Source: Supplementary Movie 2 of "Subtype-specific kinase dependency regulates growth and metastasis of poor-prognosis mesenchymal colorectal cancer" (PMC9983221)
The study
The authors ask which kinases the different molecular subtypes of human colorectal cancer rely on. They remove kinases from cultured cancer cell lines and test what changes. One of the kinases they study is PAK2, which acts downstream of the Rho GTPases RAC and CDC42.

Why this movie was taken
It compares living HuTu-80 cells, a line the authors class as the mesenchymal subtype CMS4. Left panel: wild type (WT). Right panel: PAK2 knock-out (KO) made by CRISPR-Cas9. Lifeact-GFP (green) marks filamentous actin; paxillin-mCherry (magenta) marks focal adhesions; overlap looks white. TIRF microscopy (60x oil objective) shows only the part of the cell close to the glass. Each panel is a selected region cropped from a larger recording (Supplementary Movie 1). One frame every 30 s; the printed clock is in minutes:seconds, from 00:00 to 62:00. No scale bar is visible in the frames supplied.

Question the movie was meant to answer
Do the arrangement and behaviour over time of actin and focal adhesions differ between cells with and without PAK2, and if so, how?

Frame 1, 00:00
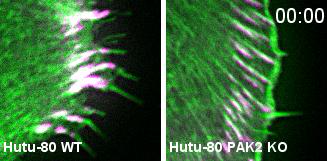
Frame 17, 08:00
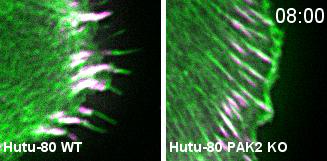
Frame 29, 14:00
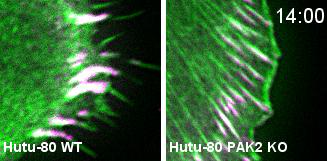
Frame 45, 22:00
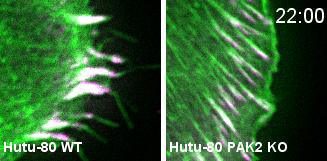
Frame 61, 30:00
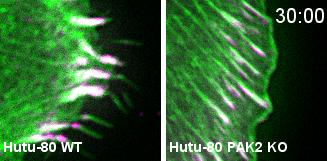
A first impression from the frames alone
A small paxillin spot ahead of the upper central adhesion precedes its outward extension. Seen: around 08:00-08:30 a small paxillin spot lies just beyond this adhesion's outer tip, at the spike root. The gap then becomes paxillin-positive, and by 14:00 the adhesion reaches farther out as a continuous curve. The notes record the growth but not the preceding spot. Inference: the adhesion may extend against inward pull by capturing a spike-borne contact ahead of it and filling the gap, unlike the expected inward elongation along an actin bundle.

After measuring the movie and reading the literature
Paxillin spot on spike joins adhesion behind it
At one adhesion in one wild-type cancer cell, small spots of the adhesion protein paxillin appear on a thin actin spike just ahead, the first slides back and joins the adhesion within about two minutes, and the adhesion later ends about 0.7 micrometres farther out; whether the spots cause this is not shown.

The tests that would show cause came out mixed or could not be run. There is no perturbation, only one wild-type HuTu-80 cell, and 0 of 1 independent recording repeats the event.

What is seen is real. Wild-type HuTu-80 adhesions sit at the cell edge, each continued by an actin spike. At the upper central adhesion a distinct paxillin peak appears about 1 um ahead at frame 15, 1 min earlier than the reader reported. It brightens from 45 to 219 grey levels by frame 18, moves inward about 0.9 um in 2 min, and the gap fills. A second bead appears at frame 19. The edge steps out as the first spot joins, falls back in frames 23-26, thickens abruptly at frames 26-27 and ends about 0.7 um farther out. Drift, repeated frames and saturation do not explain this.

The interpretation needs narrowing. The spot is not a fixed contact resisting inward pull: it travels inward. The adhesion had been almost as long in frame 1, so part of the gain is recovery. In the region, 10 of 20 tracked spots joined an adhesion position and 10 did not; 3 of 3 extensions had a prior spot, but so did 17 of 44 stable windows (p=0.07).

Across the whole cell the association is stronger (14 of 18 onsets versus 56 of 111 stable windows, p=0.04; shift tests p<=0.001). Yet running time backward leaves an association at one threshold (20 of 31 versus 81 of 203, p=0.01), and the knock-out cell shows it more strongly backward than forward. The detector therefore counts flicker and other adhesions too. For extensions past the previous 10-min maximum the wild-type counts are 7 of 9 (p=0.17) or 6 of 7 (p=0.015), depending on threshold. I put causation at about 30%.

In MDST8 knock-out, a dot ahead of an adhesion grows rearward into its own adhesion and does not join the older one. No role of PAK2 can be claimed.

The source paper links wild-type adhesions to filopodia, and its Fig. 4E kymograph line runs along this adhesion, but neither it nor Supplementary Fig. S3 resolves or discusses the event.

The nearest opened paper, PMC6345628, reports paxillin at the tip of stable filopodia, then shaft clusters, possibly carried by retrograde flow, that give rise to focal adhesions. PMC4167701 reports rearward elongation and lateral merging. What remains is one resolved event of a cluster joining an existing adhesion that later ends farther out: a modest variant, with cause and mechanism untested.

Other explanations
1) Spots are common and incidental, and the adhesion lengthens for another reason (filopodium pulling, adhesion growth, recovery of earlier length). About 40% for the cause of the extension. For: 17 of 44 and 56 of 111 stable windows also had spots; 10 of 20 spots did not join; the main filling came about 4 min after the first merge; reversed-time association. Against: the low-threshold edge steps out exactly when the spot joins.
2) The shaft fills continuously and the spot is a local brightening or a height change in TIRF as the spike touches the glass. About 15-20%. For: Lifeact on the spike changes at the same time. Against: a peak tracked through five frames with a trough between it and the adhesion.
3) Drift, repeated frame, compression or saturation. Under 2%.
4) The reader's fixed contact captured 'against inward pull'. Not supported as worded: the spot itself moves inward.

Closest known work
Nearest: PMC6345628 (Filopodome, Curr Biol 2019; opened). In live U2OS cells at 30 s intervals, paxillin in stable filopodia appears briefly at the tip, then clusters in the shaft 'possibly due to actin retrograde flow', and the clusters give rise to focal adhesions upon lamellipodium advance. Same: spike-borne cluster, rearward shift, growth. Differs: MYO10 expression; seeds new adhesions. Left as new: a cluster joining an already existing adhesion, which later ends farther out (1 resolved event).
PMC4167701 (Hu, PLoS One 2014; opened): beta3-integrin filopodia adhesions elongate rearward to the cell edge; new clusters form at their sides and merge. Differs: lateral merging, advancing lamellipodium, fibroblasts. The MDST8 KO dot fits this.
PMC6689027 (opened by keyword): forces on filopodia adhesions; no match in passages seen.
PMC5651867 (abstract opening only): adhesion components precede the filopodium, the reverse order.

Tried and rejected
Straight-band kymograph mixed in another adhesion; replaced by a path-following one. Whole-cell fate test: 16% of 64 spot detections versus 1% of 351 paxillin-free spike positions became adhesion, but detections are not independent, brightness persistence favours this, near positions were masked, and it crashed before plotting; KO gave 0 spots, no WT/KO claim made. ROI extension test had only 3 events. Radial whole-cell test was strongly positive in WT and KO alike, so I ran a time-reversed control, which weakened it. Its KO result shows the detector is not specific to spikes. The MDST8 KO 'repeat' was rejected on closer frames.

